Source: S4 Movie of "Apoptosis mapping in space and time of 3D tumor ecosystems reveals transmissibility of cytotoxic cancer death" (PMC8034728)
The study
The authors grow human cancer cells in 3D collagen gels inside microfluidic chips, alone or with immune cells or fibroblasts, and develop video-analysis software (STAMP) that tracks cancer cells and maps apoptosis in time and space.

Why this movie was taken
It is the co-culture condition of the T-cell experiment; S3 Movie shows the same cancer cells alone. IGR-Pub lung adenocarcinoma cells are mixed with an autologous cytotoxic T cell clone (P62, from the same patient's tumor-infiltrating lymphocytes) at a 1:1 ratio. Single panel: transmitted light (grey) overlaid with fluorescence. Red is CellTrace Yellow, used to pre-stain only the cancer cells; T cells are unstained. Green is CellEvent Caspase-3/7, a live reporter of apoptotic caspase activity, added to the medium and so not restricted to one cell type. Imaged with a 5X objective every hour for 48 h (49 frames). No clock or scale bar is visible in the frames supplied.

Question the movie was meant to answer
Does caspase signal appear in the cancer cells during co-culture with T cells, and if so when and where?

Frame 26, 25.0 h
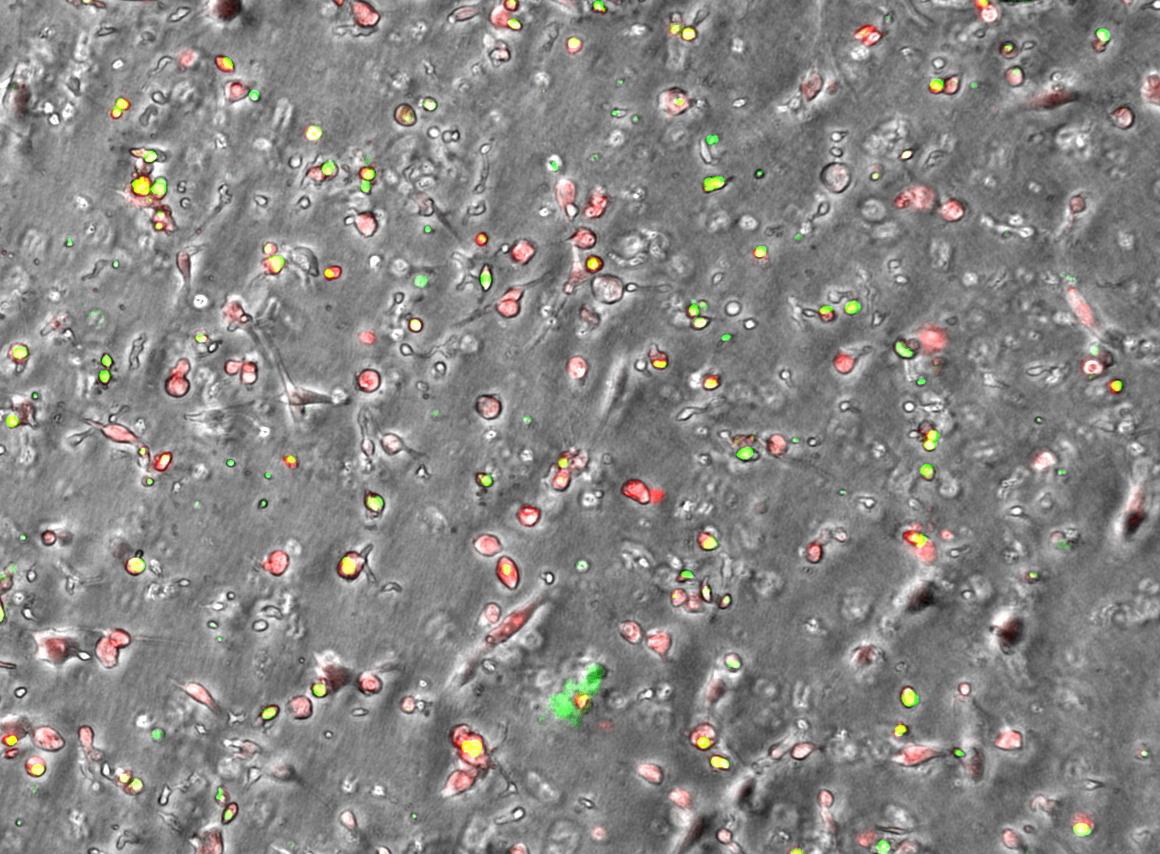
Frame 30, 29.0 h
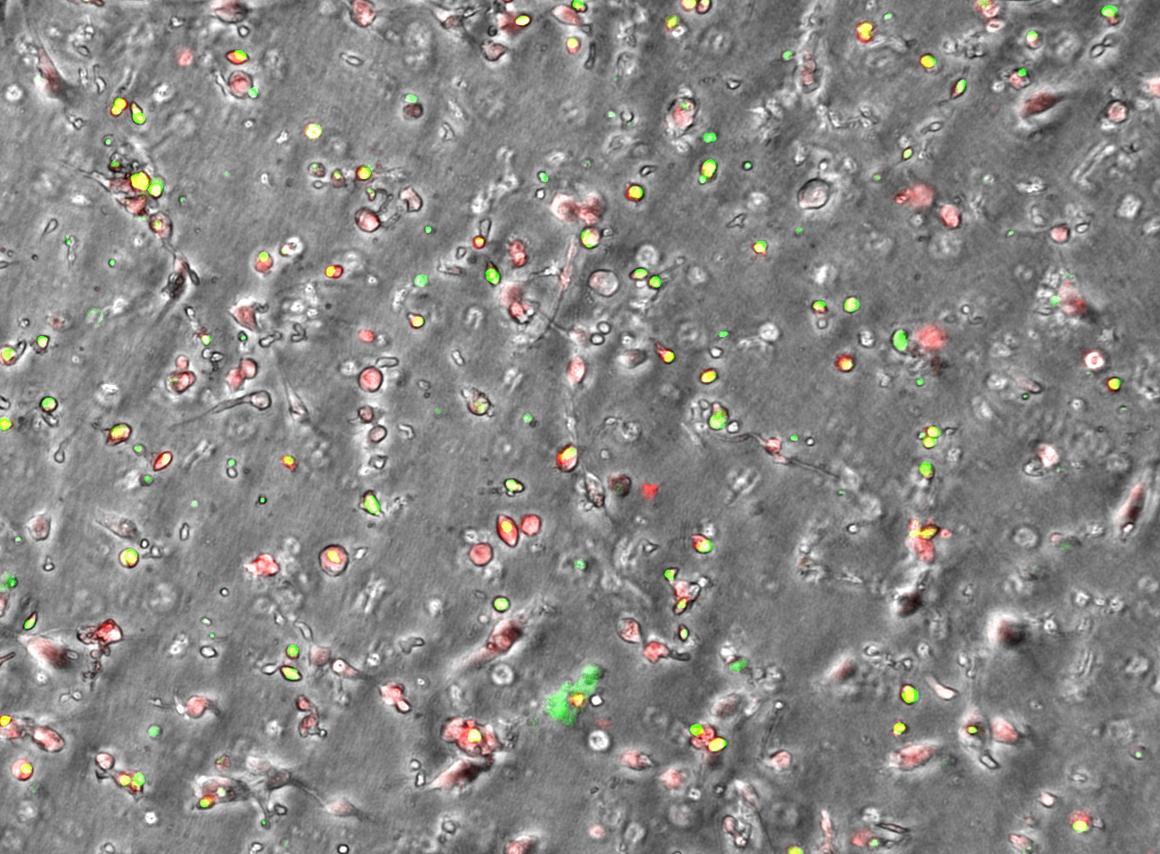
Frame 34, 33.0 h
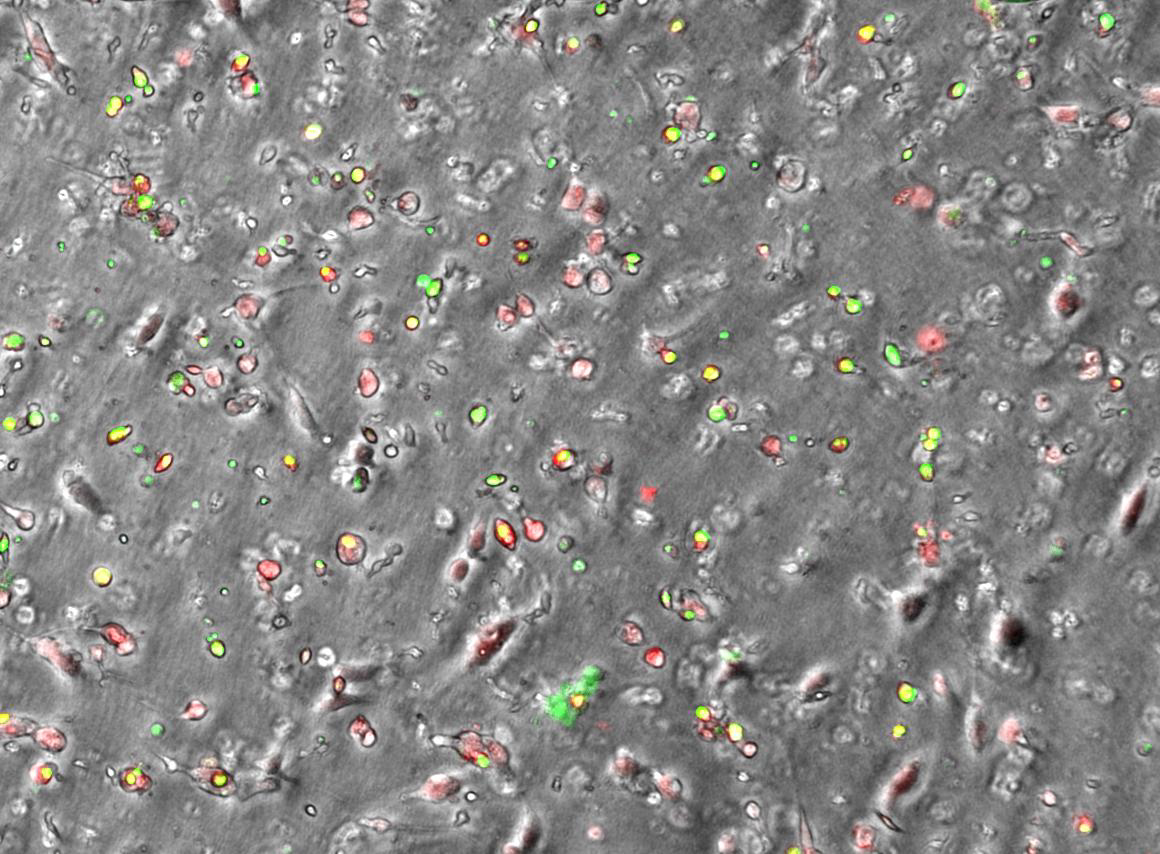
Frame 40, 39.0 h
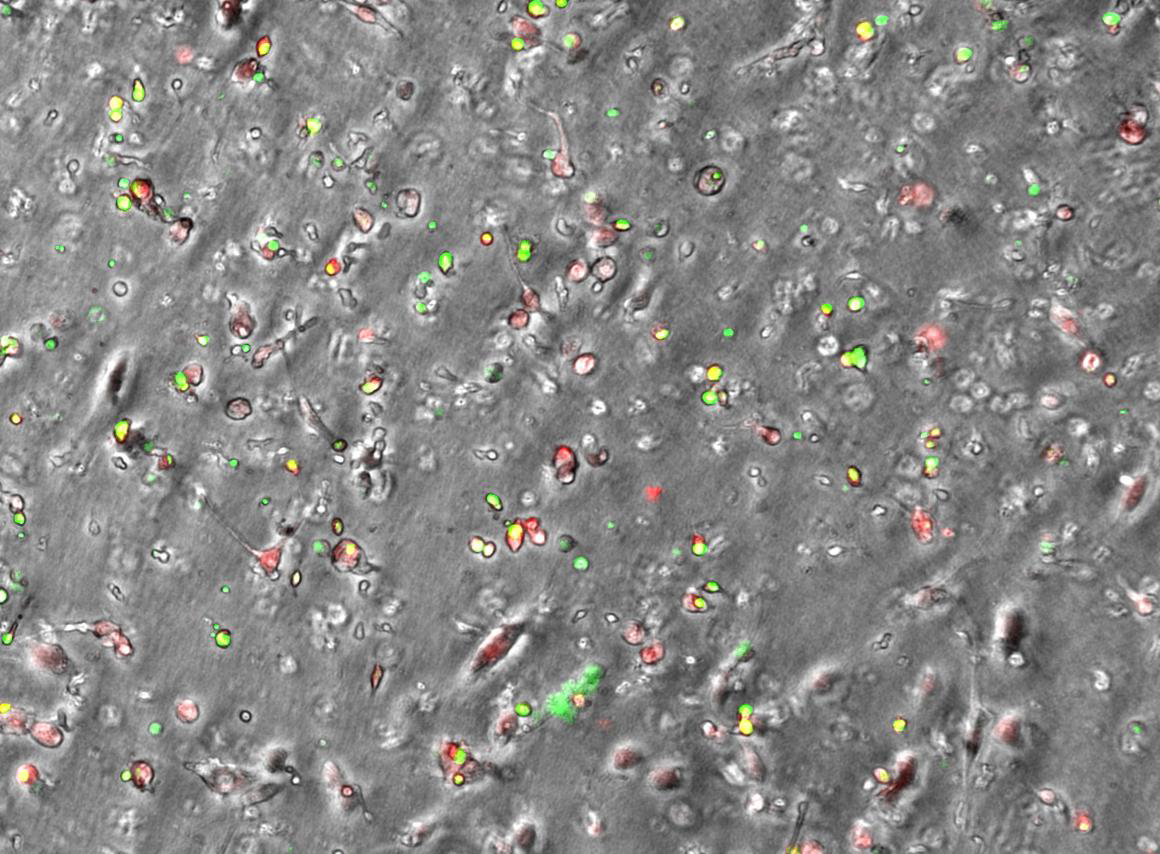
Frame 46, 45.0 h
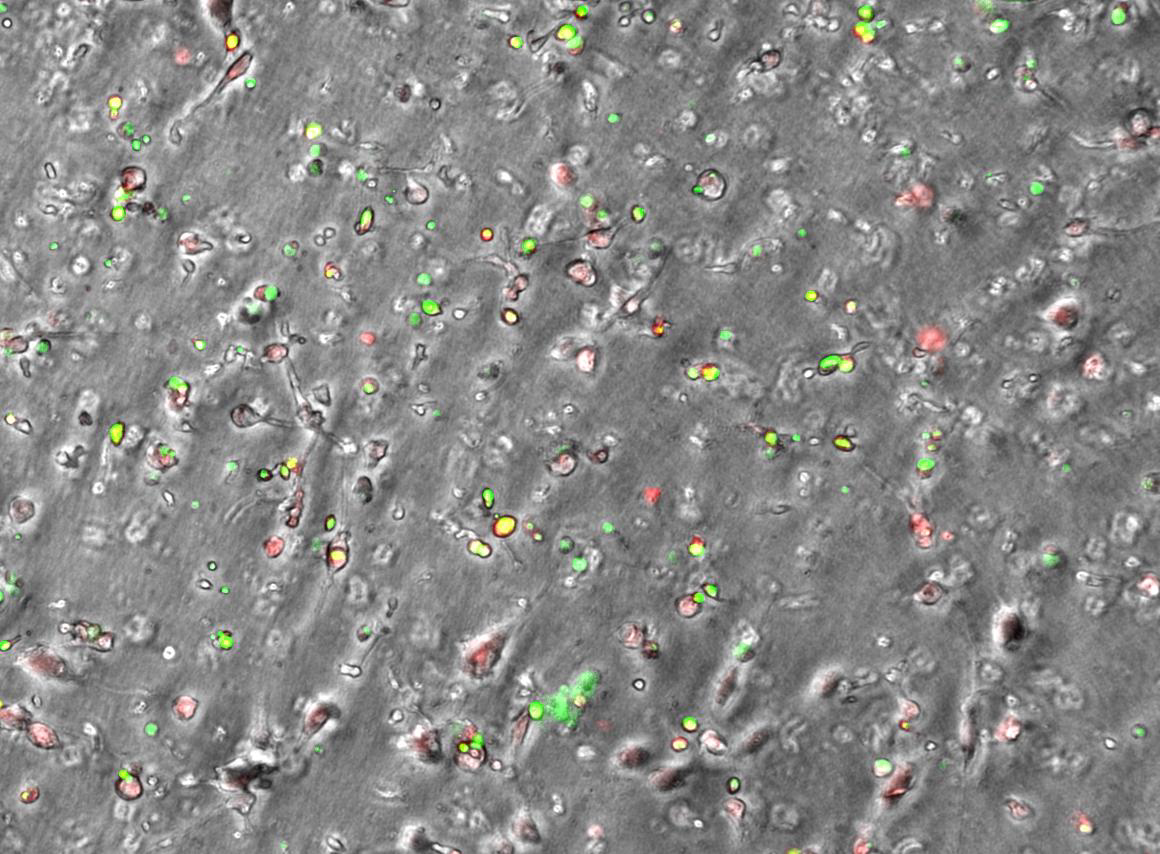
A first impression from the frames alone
Both daughters of one division activate caspases within about two hours of each other. Seen: a round labelled cell becomes two-lobed at 31 h, the daughters separate and elongate at 32-33 h, one is positive at 35 h and the other by 37 h. Thin unlabelled bodies lie just above them at 35 h, but no docking is seen before the first condenses. Inference: a lesion inherited from the mother (sublethal T-cell hit, mitotic error, dye stress) would explain paired timing better than two independent hits; one T cell striking both in turn also fits.

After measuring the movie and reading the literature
Sister cancer cells sometimes die together among T cells
In one movie of lung cancer cells attacked by killer T cells, 5 of 16 cell divisions found were followed within about two to six hours by caspase activation in both new cells, against 0 of 27 without T cells, but whether this pairing exceeds what crowded, fast killing gives by chance is not settled.

The event is real. A round, dye-labelled lung cancer cell divides at 31 h. Its daughters spread at 32-33 h; the upper condenses at 34 h and is caspase-positive at 35 h, the lower condenses at 35 h and is positive by 37 h. No drift or repeated frame could create this.

It is not alone. The neighbouring cell divides at 39 h and both products are positive at 42 h. Three more divisions, at 9, 13 and 15 h, gave two positive daughters within about 2-6 h, one with a less certain daughter. That makes 5 of 16 divisions found in this field, plus one probable. Against it stand three divisions with only one death seen and three with both daughters seen negative; four could not be fully followed.

The same cells without T cells gave 0 of 27 paired deaths within 8 h. One early pair there died together, but no division was seen, so it is uncounted. Deaths are far rarer in that movie, so fewer pairs are expected in any case.

Is the pairing more than crowded killing? I cannot say. Only two of the five pairs were picked up at division without knowing the outcome. In that subset 2 of 11 divisions were paired, and 2 of the 5 with any death, which chance could give. The full set looks unusual against a 0.3 neighbour baseline from a small hand-read sample, but not against the raw ratio of 0.52 at 25-50 px. The automatic neighbour tracker had poor recall. Daughters die at a rate similar to the crude field rate.

The inherited-lesion reading is untested. The first reader saw no docking, but unlabelled bodies touch this mother and lie against its daughters at 32 h, so shared or successive T-cell hits remain open. Published sublethal damage has a half-life near one hour, which counts against a hit carried over several hours. Shared exposure and shared cell state are the simplest account.

The passages read and Figs 3, 4 and 6 do not mention or show sister pairs; neither do the review responses. Paired sister fate is established for cisplatin. A few searches found no report for T-cell killing. Labelled T cells, a nuclear label, faster frames and blind tracking of every division would decide it.

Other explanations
1. Coincidence or local clustering of independent deaths, about 0.25. The crude hazard is 0.04-0.10 onsets per live red blob per hour, inflated by fragments. In 28 random neighbours read by eye, about 3 of 11 clean cases turned positive within 2 h; most other index onsets were detector errors. Five of 6 exceeds a 0.3 baseline (P about 0.01; 5 of 7 about 0.03 by hand) but not the raw 0.52 ratio at 25-50 px (P about 0.13). In the outcome-independent subset 2 of 5 is not unusual at all. 

2. Lesion inherited from a mother hit by a T cell, about 0.12. Contacts with mothers allow it; published sublethal perforin damage has a half-life near 57 min, shorter than the 2-6 h delays. 

3. Mitotic error or dye stress alone, about 0.05. S3 has the same dye and 0 of 27 paired deaths. In S4 about 10 of 32 daughters died within 6 h, a rate similar to the crude field hazard. 

4. Death signal from first to second daughter, about 0.08. It matches the paper's general proposal and is not separable here.

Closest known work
PMC6299096 (opened at matching passages), the nearest: HCT116 sisters share fate about 80% of the time under cisplatin, apoptosis times correlate, and unrelated cells at the same distance do not match. Same: paired sister fate. Differs: a drug, far more pairs, and a working distance control. What would be left as new is only the setting, T-cell killing in 3D gel, in 5 pairs. 
PMC8410835 (opened at matching passages): CTL sublethal damage adds up and decays with a half-life near 57 min; no match for daughter or sister, mitosis only as counted in vivo nuclei. 
PMC6303304 (abstract in search only): sister correlations under chemotherapy. 
PMC9166723, PMC7386628 (search listing only): T-cell cooperation and multiple-hit killing.

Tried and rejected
The first division detector missed the index pair; the loosened one finds it but needs the eye and misses crowded divisions such as the one at 39 h. The tracked neighbour control gave 6-8% at all distances, below its own hazard, so recall is poor and it was not used as baseline. An early S3 pair, both positive at about 6-7 h, was not counted because no division was seen; if they were sisters born before imaging, it would be a paired death without T cells. S3 single-death pairs: 4 divisions, first green 7-10 h after division; in one the sister followed about 7 h later, but in two the daughters look merged, so the sister's state is unclear. An earlier count of six S4 divisions with no early death was too generous; after following them further only three have both daughters seen negative. Doxorubicin movies (other cell line, drug) were not opened.

